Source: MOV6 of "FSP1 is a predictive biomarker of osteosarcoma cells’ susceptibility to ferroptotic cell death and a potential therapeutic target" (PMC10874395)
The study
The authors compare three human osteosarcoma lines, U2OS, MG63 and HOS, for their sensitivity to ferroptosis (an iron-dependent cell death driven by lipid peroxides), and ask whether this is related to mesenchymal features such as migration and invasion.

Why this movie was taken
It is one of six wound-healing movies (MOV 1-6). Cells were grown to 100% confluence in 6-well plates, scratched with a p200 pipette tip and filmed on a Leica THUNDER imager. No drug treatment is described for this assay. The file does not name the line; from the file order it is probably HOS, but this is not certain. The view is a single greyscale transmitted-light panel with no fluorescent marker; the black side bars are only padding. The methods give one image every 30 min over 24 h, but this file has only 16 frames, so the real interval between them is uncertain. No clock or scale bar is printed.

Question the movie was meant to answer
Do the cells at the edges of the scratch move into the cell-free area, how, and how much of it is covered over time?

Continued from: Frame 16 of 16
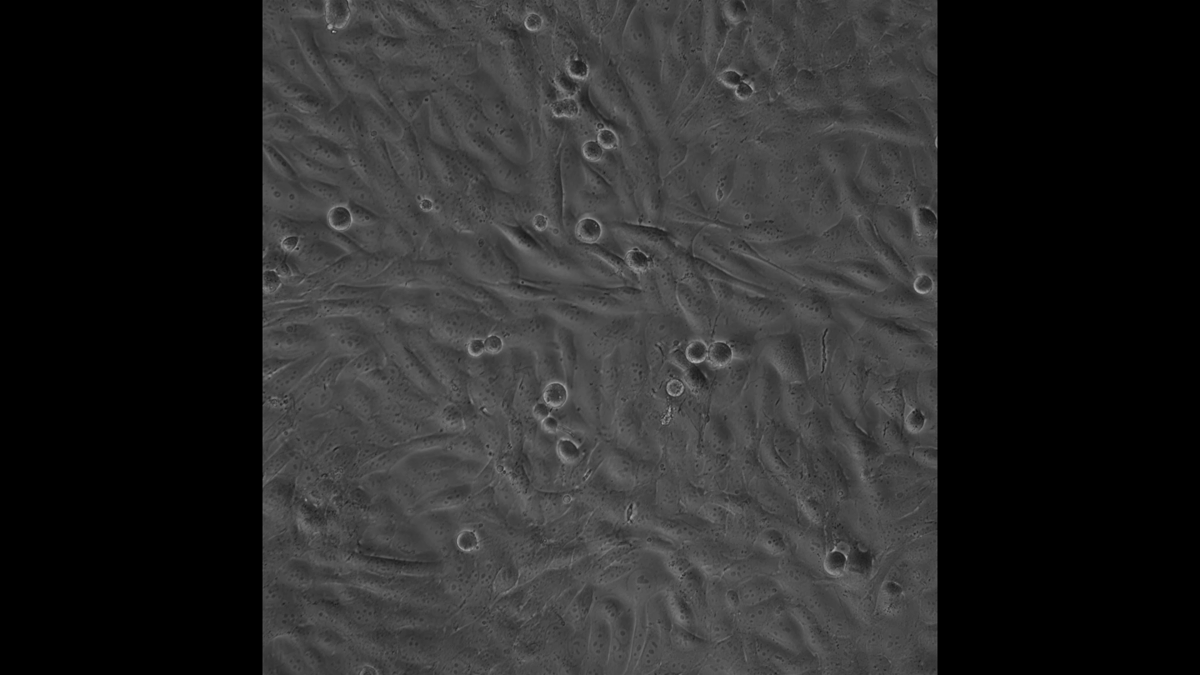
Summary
A scratch frees osteosarcoma cells, probably HOS, of neighbours on one side. In wounded cultures generally, actin assembly then pushes out protrusions while adhesion and myosin contraction move the body. Here the bare strip spans about 60% of the field height at frame 1. Both fronts are moving by frame 2, the upper one further at first; the lower one matches its pace by frame 3 as its scraped ridge clears. The gap is about four-fifths of its starting width at frame 3 and one-quarter at frame 9, shrinking fairly steadily. From frames 5 to 9 leaders stretch, trail tails and outrun followers, and one crawls free. Opposing cells interleave at frame 11, leaving a bare pocket. Closure is almost complete at frame 13 and essentially complete by frame 15. Round cells become touching pairs and then flatten, so division probably adds cells, while some granular or blebbing cells probably die. Afterwards the sheet keeps rearranging and dividing. Hours cannot be assigned because the frame interval is uncertain.

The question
Yes: cells from both edges enter the gap and cover essentially all of it. The movie answers this clearly for extent (frames 1, 3, 9, 11, 13 and 15) and partly for mechanism. Frames 5 to 9 show loosely coordinated crawling: cells pass fixed marks, leaders draw out tails, and one separates. A fragment torn from one mark travels forward within the sheet while the rest stays put, so cells behind the edge pull too. Lamellipodia are inferred, since the margins are blurred and actin is unlabelled. Division probably contributes, but its share cannot be measured without blocking it. Speed cannot be given without a scale and a certain interval. Among companion movies with the same number of frames, MOV5, whose cells look similar, also closes, whereas MOV1 and MOV3 still have a gap at the last frame. With lines and intervals unconfirmed, that only suggests a ranking and says nothing about ferroptosis sensitivity.

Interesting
1. A leader breaks away and crawls alone by frames 8 to 9. Its traction may exceed weak cell-cell adhesion, as in a mesenchymal state. Detachment is fairly certain, although a very fine tether could be missed; the cause is a guess. Traction force microscopy with labelled cadherins, and raising or lowering N-cadherin, would test it.

2. Division and traction probably continue after closure: frames 13 to 16 show new pairs and moving debris. Contact inhibition may be weak, or crowding may not yet be limiting. The first is moderately certain, the explanation is not. Longer filming with a FUCCI cell-cycle reporter and YAP staining, at several densities, would help.

3. From about frame 13 cells lie in bundles, along or oblique to the old midline above it and more across it below. The similar movie MOV5 also forms a band along its closed wound with cells more across it beneath. Each front may leave its migration direction in the tissue, or crowding alone may align cells. The pattern is visible but weak below the midline, so confidence is low to moderate. Orientation maps across replicate wounds and unwounded sheets, with division blocked, would separate these.

